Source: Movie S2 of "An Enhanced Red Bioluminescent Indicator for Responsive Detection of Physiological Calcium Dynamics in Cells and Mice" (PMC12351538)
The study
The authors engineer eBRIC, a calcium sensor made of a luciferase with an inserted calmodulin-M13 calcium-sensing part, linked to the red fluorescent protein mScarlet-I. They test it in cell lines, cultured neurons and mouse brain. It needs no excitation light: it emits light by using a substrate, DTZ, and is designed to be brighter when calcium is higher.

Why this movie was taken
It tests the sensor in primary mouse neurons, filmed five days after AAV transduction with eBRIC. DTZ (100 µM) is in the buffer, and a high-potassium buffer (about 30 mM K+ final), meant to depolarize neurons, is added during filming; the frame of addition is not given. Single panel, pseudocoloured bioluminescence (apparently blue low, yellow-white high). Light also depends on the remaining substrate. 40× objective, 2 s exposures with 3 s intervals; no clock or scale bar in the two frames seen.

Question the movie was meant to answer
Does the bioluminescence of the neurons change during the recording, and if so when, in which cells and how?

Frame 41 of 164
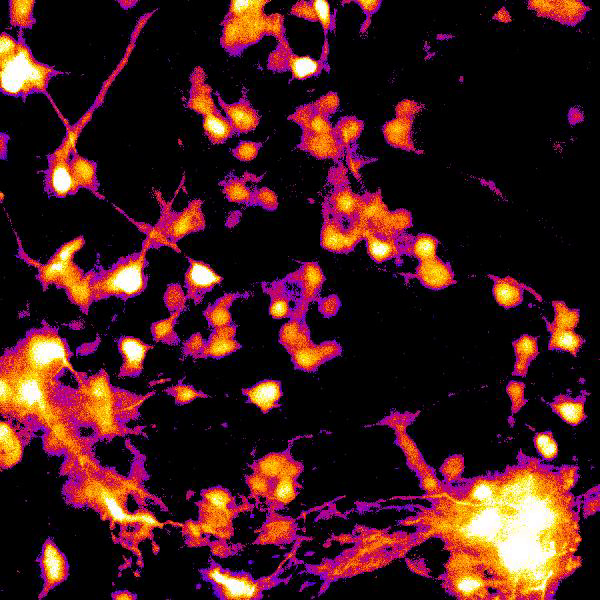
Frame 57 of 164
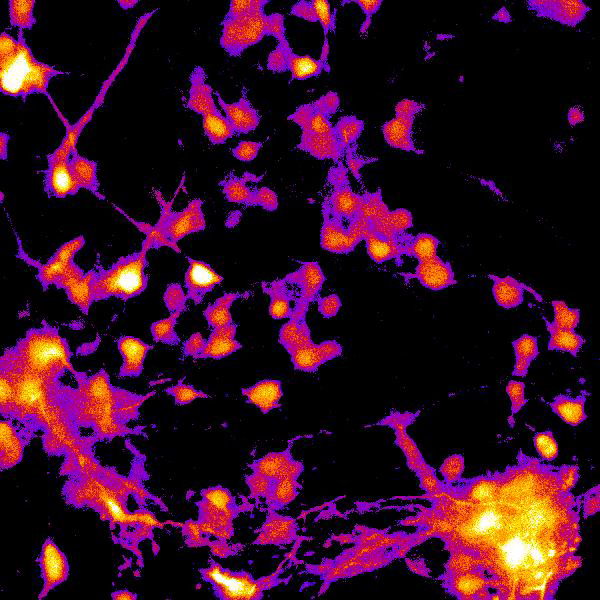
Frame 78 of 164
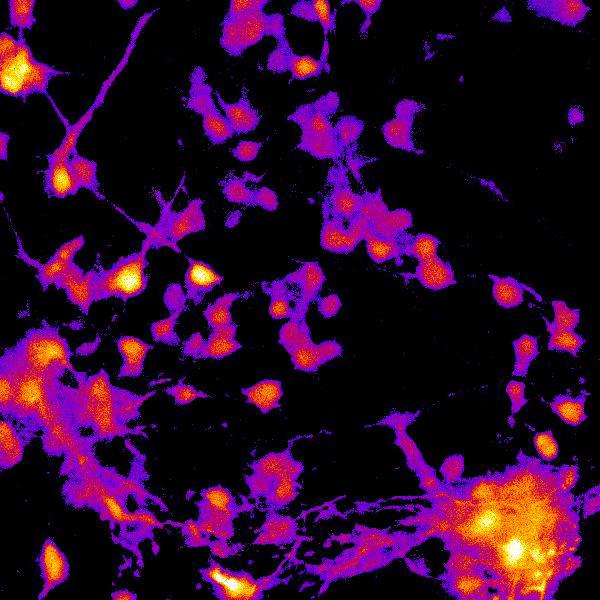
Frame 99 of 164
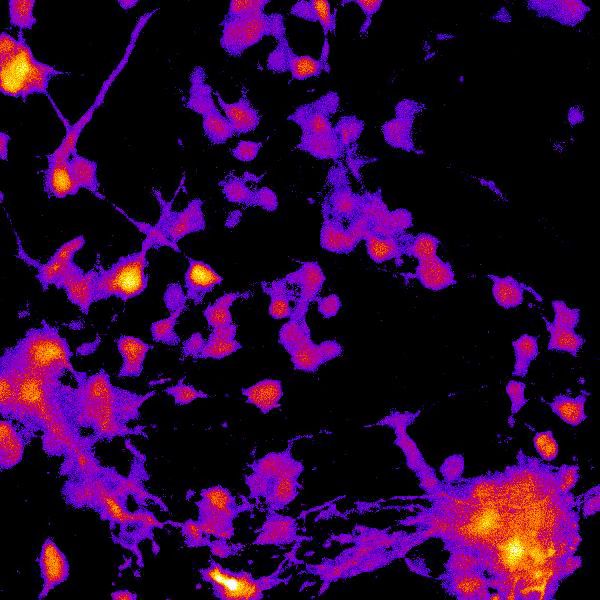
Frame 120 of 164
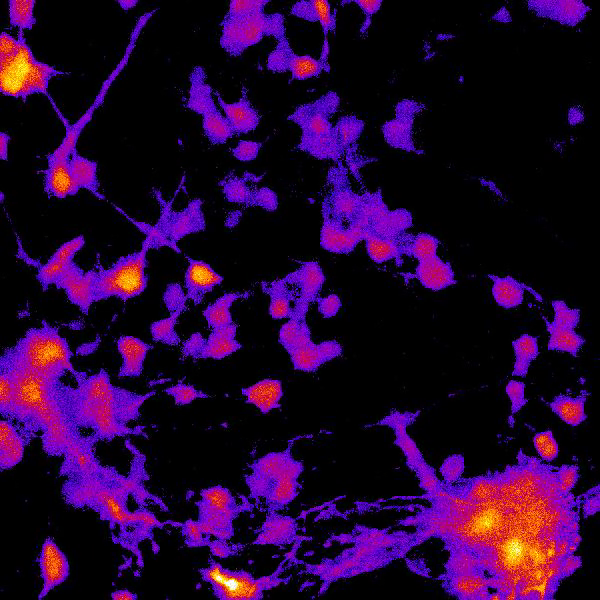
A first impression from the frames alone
Two touching neurons swap brightness rank during the high-potassium plateau. Seen: at frame 1 and after the jump (frames 41-61) the lower-left soma of the pair is clearly brighter. Over about frames 66-89 they become equal, and from about 89-98 to the end the upper-right soma is brighter. This corrects the earlier note that bright somata keep their rank order. Established: substrate loss, or any frame-wide scaling, multiplies adjacent cells by nearly the same factor and cannot reverse their order. Inference: calcium clears or channels inactivate faster in one cell, or that cell loses active luciferase faster because of its greater turnover. It is one of the few places where the slow phase shows a cell-specific process despite unknown substrate decay.

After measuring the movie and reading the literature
Two neighbouring neurons trade brightness after potassium addition
In one pair of touching cultured neurons, the brighter cell became the dimmer one several tens of frames after potassium was added; shared loss of the light-making substrate cannot do this, while different calcium timing in the two cells probably can but was not tested directly.

One pair of touching neuronal somata reverses its brightness order after potassium is added; the cause is untested. Before the addition the lower-left soma (LL) gives about 1.23 times the light of its upper-right neighbour (UR), at frames 46-52 1.48 times, at frames 95-105 0.84 times, and at the end 0.90 times. The crossing falls at frames 72-78. Region size, background subtraction and a second colour decoding leave the order unchanged, and the somata barely move. The first reader's observation is correct, for this pair. It is the only one of 60 nearby pairs that swaps, and it was chosen because it swapped.

The reversal needs something that differs between the cells, because shared substrate loss and dilution scale both alike. Unclipped rims show the difference: UR has a large early component that is gone by about frame 47, whereas LL stays above the population at frames 47-55 and falls below it from frame 70. Over frames 57-87 LL declines fastest of 78 somata and UR second slowest.

Different calcium timing explains this best. Turnover-driven enzyme loss should be steepest at peak light; LL's steepest loss comes later, its final light relative to baseline is ordinary, and the ratio partly recovers. In the paper's fluorescence image UR appears to hold more sensor, so LL's early excess of light suggests higher calcium per sensor. "LL clears faster" is therefore incomplete: UR cleared first, LL later.

Several measurements weaken this. The ratio does not return to its starting value, with most of the lasting shift in UR (+0.22 log units; LL -0.09; s.d. 0.19). Across cells, weak correlations run in the direction enzyme loss would give. LL's core shoulder is modest and partly clipped, and late acceleration is rare (1 of 57 unclipped cells). Cell-specific substrate entry is not excluded. The deciding tests, per-cell light over mScarlet, ionomycin saturation and a calcium-insensitive control, cannot be run here, and no second potassium movie exists.

The paper plots mean ± s.d. for neurons and no individual decay traces (Figure 3B; Figure S2). Different calcium timing among neurons under one KCl stimulus is already published (PMC12839610). What remains is a modest single-pair example hidden by the mean curve.

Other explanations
1. Faster loss of active luciferase in LL (about 15%). For: LL gives more light from apparently less sensor; the weak cross-cell correlations and the incomplete return above. Against: such loss should be steepest at peak light, whereas LL's rim declines like most cells at first and fastest at 57-87; LL's final/pre ratio is ordinary (2.34, 36th percentile); the ratio rises again, 0.84 to 0.90; other bright cells (index >140) have late/early ratios of 0.49-0.69, LL 0.39.

2. Cell-specific substrate entry, pH or swelling (about 15%). For: CaBLAM authors suggest substrate diffusion varies between HeLa cells (PMC12791009). Against: it would have to change direction within the movie in touching cells. Not excluded.

3. Display, clipping, palette, halo or focus (about 5%). Against: second decoding, four radii, background subtraction, unclipped rims and stable position. The true peak ratio at frames 31-41 stays hidden.

4. Uniform substrate loss or dilution: excluded as the cause of the reversal, since it scales both cells alike; it probably adds to the general decline.

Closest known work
Nearest: PMC12839610 (passages opened). Under one KCl stimulus, hippocampal neurons differ in calcium timing and waveform (presumed GABAergic cells earlier, others oscillating). Same: cell-specific calcium dynamics under shared KCl. Differs: onset delays and oscillations by fura-2, not a slow decay or a rank swap.

PMC9270435 (passages opened): predecessor BRIC in mouse neurons with 30 mM K+; BREP control changed little; mean ± s.d. only in the passages read.
PMC12791009 (passages opened): CaBLAM in KCl-depolarised neurons; variability noted in HeLa cells; no swap in the passages read.
PMC9795003 (passages opened): timing differs between regions of one neuron under 50 mM KCl.
Search abstracts only: PMC7711227, PMC6709205.

Left as new: only the one-pair example, in a bioluminescent recording, of a brightness reversal that the mean curve hides.

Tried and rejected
Saturation as the whole cause: rejected with unclipped rims. Drift, focus, neighbour halo: rejected. Palette error where luma is flat: checked with red minus blue. Neighbours swapping generally: rejected, 1 of 60. A late shoulder as a general feature: rejected, 6 of 78 cells, 1 of 57 unclipped. A small UR step at frames 79-88 is within decoding noise and was not pursued.

